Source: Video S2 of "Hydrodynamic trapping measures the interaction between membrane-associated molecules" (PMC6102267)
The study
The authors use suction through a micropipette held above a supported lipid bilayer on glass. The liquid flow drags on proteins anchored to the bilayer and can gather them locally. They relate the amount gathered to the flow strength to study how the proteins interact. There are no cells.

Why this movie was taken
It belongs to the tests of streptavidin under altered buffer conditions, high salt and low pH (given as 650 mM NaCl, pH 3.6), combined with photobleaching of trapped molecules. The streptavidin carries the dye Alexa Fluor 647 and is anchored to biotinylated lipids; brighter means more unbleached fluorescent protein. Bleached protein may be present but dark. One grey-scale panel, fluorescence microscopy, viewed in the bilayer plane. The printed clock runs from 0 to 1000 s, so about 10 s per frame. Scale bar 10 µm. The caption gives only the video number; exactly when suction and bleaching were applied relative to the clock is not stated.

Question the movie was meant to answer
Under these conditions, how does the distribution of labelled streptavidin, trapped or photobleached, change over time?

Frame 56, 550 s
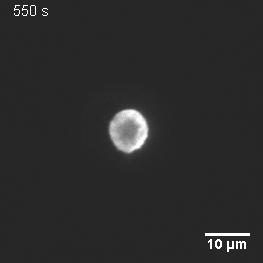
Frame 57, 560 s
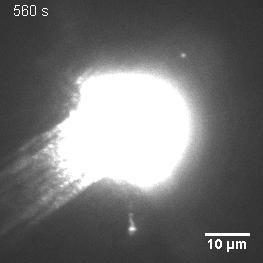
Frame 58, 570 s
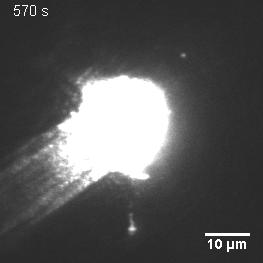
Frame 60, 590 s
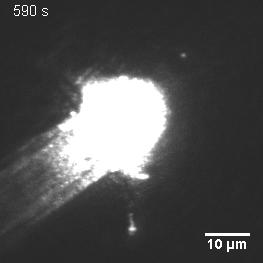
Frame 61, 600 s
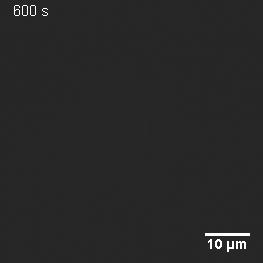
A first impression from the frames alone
The longer second pulse does not immobilise most of the mobile layer around the core. Seen: before the second pulse the disc is about 8.7 by 9.7 µm; the final excluding area is about 6.5 by 7 µm, close to the disc just after the first pulse (about 6.7 µm). The second pulse is seen in at least four frames (57-60), the first in two (17-18), and the second darkens the whole disc. If light dose alone fixed packed protein, the silhouette should match the frame 56 disc. Inference: fixation may need more than light, for instance denser packing, a static layer, glass contact or longer residence. Alternatively the annulus formed separate small linked pieces that dispersed unseen, or dye far from the core bleached before enough links formed. Intensities of the two pulses are unknown.

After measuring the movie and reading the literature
Second bleach fixes little of outer protein layer
In the one event filmed, a second light pulse bleached over 90% of the streptavidin signal around an already fixed patch, yet the area left immobile afterwards was only about half of the pulsed disc; whether the missing layer was still in the trap throughout the pulse cannot be seen.

The claim that matters most rests on something unseen: whether the outer layer was in the trap throughout the second pulse. Frames 57-60 are saturated, frame 61 is black and bleached protein is dark. This is one event in one movie; neither other movie has bleaching.

What is seen is this. Suction packs streptavidin into a mobile disc. The first pulse removed about 40% of its fluorescence. When the trap was moved later, the unbleached annulus gathered since then dispersed in 10-20 s while a dim core of 24-25 um2 stayed, about 77% of the disc present at the pulse. The trap returned and packed new protein around the core, giving about 62 um2. The second pulse left 1-2% of the signal in the core and 6-9% in the annulus. When protein from a neighbouring unpulsed trap later spread, it outlined a fixed hole of 37 um2, falling to 32 um2. Measured over the same sector and contours, the hole exceeds the earlier core by 8-14 um2 at half level, about 20-37% of the 38 um2 annulus. Against the disc just after pulse 1 it adds almost nothing. The reader's sizes are right.

The annulus was as bright as the first disc and had gathered at least as long, so the reader's ideas of denser packing or longer residence gain no support. Scattered light suggests similar power over twice as many frames; the dose is unknown.

Several results count against a simple reading. At frame 62 the fresh ring lies at 3.8 um, inside the former edge at 4.44 um, and is no wider than the optical blur (0.83-0.89 against 0.86 um). It is a thin rim around a dark zone of about 44-46 um2. So up to half of the annulus may have been held at first, and the outer part had already left or contracted before release. The hole then shrinks by 12-15%, so some rim may have dissolved, although the plume gradient also affects early frames. Early loss, which the reader named as a refutation, cannot be excluded.

The paper reports that bleaching immobilises trapped streptavidin, with unknown cause. Supplementary Fig. S1 shows stills after both bleaches and the hole, without sizes. It identifies the channel as Alexa 488, with half the protein on Alexa 647, so total photochemistry is not visible. Bleaching-driven linking is known elsewhere.

Verdict: the mismatch is real; most of the annulus was not permanently fixed (0.8), but that it was lit in the trap and still escaped fixation is less certain (0.45). The cause is untested.

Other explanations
1. Part of the annulus left the trap or contracted during the pulse or f61 (0.35). For: thin blur-limited ring at r 3.8 um, inside r 4.44 um. Against: strong depletion around the trap persists at f62 and the ring keeps gaining protein to f65, so suction was working by then; nothing is known for f57-61.

2. A larger zone was fixed first, then dissolved or broke up (0.15). For: ring encloses 44-46 um2, hole 37-39 then 32-34 um2; ring grain stable f62-65 (0.53-0.86), faint static ring f70-78 (0.79-0.94). Against: grain pattern is lost when the trap moves (f65 vs f70, 0.06), and the faint ring is only about 4 grey levels high.

3. Weak light at the annulus (0.03). 6-9% of brightness left; saturated patch covers the disc.

4. Threshold, drift or display artefact (0.02). Rejected by three contour levels and the fixed speck.

5. Dye-channel effect (0.1, can coexist): pulse wavelength unstated, half the protein carries the other dye.

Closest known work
PMC6102267 (opened) is nearest: same experiment, reports photobleaching-triggered immobilisation of packed SA and shows stills after both pulses. Left as new: the measured mismatch between pulsed disc and final fixed area, and between the two pulses. PMC4876456 (opened, passages): bleaching dye-biotin links it to membranes through reactive oxygen, amount scaling with bleached molecules; a small molecule on cells, only a lead for mechanism. PMC9316181 (title and opening only): SA on biotinylated bilayers, no light. Other searches found no repeated-pulse study.

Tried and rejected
Threshold 45 for the hole merged with depleted surroundings at f79 and f81; replaced by local contours. Automatic half-maximum leaked for f54 and f56, and the f56 polar contours in a check also failed at 50 and 75% because of the dim core; checks used. My first reading of the ring as fresh protein mixed into a 1 um mobile dark layer is withdrawn: the ring is blur-limited. Ring grain does not survive the trap move (0.06). Label brightness gives no sign of lower density in the annulus, with the limits stated.

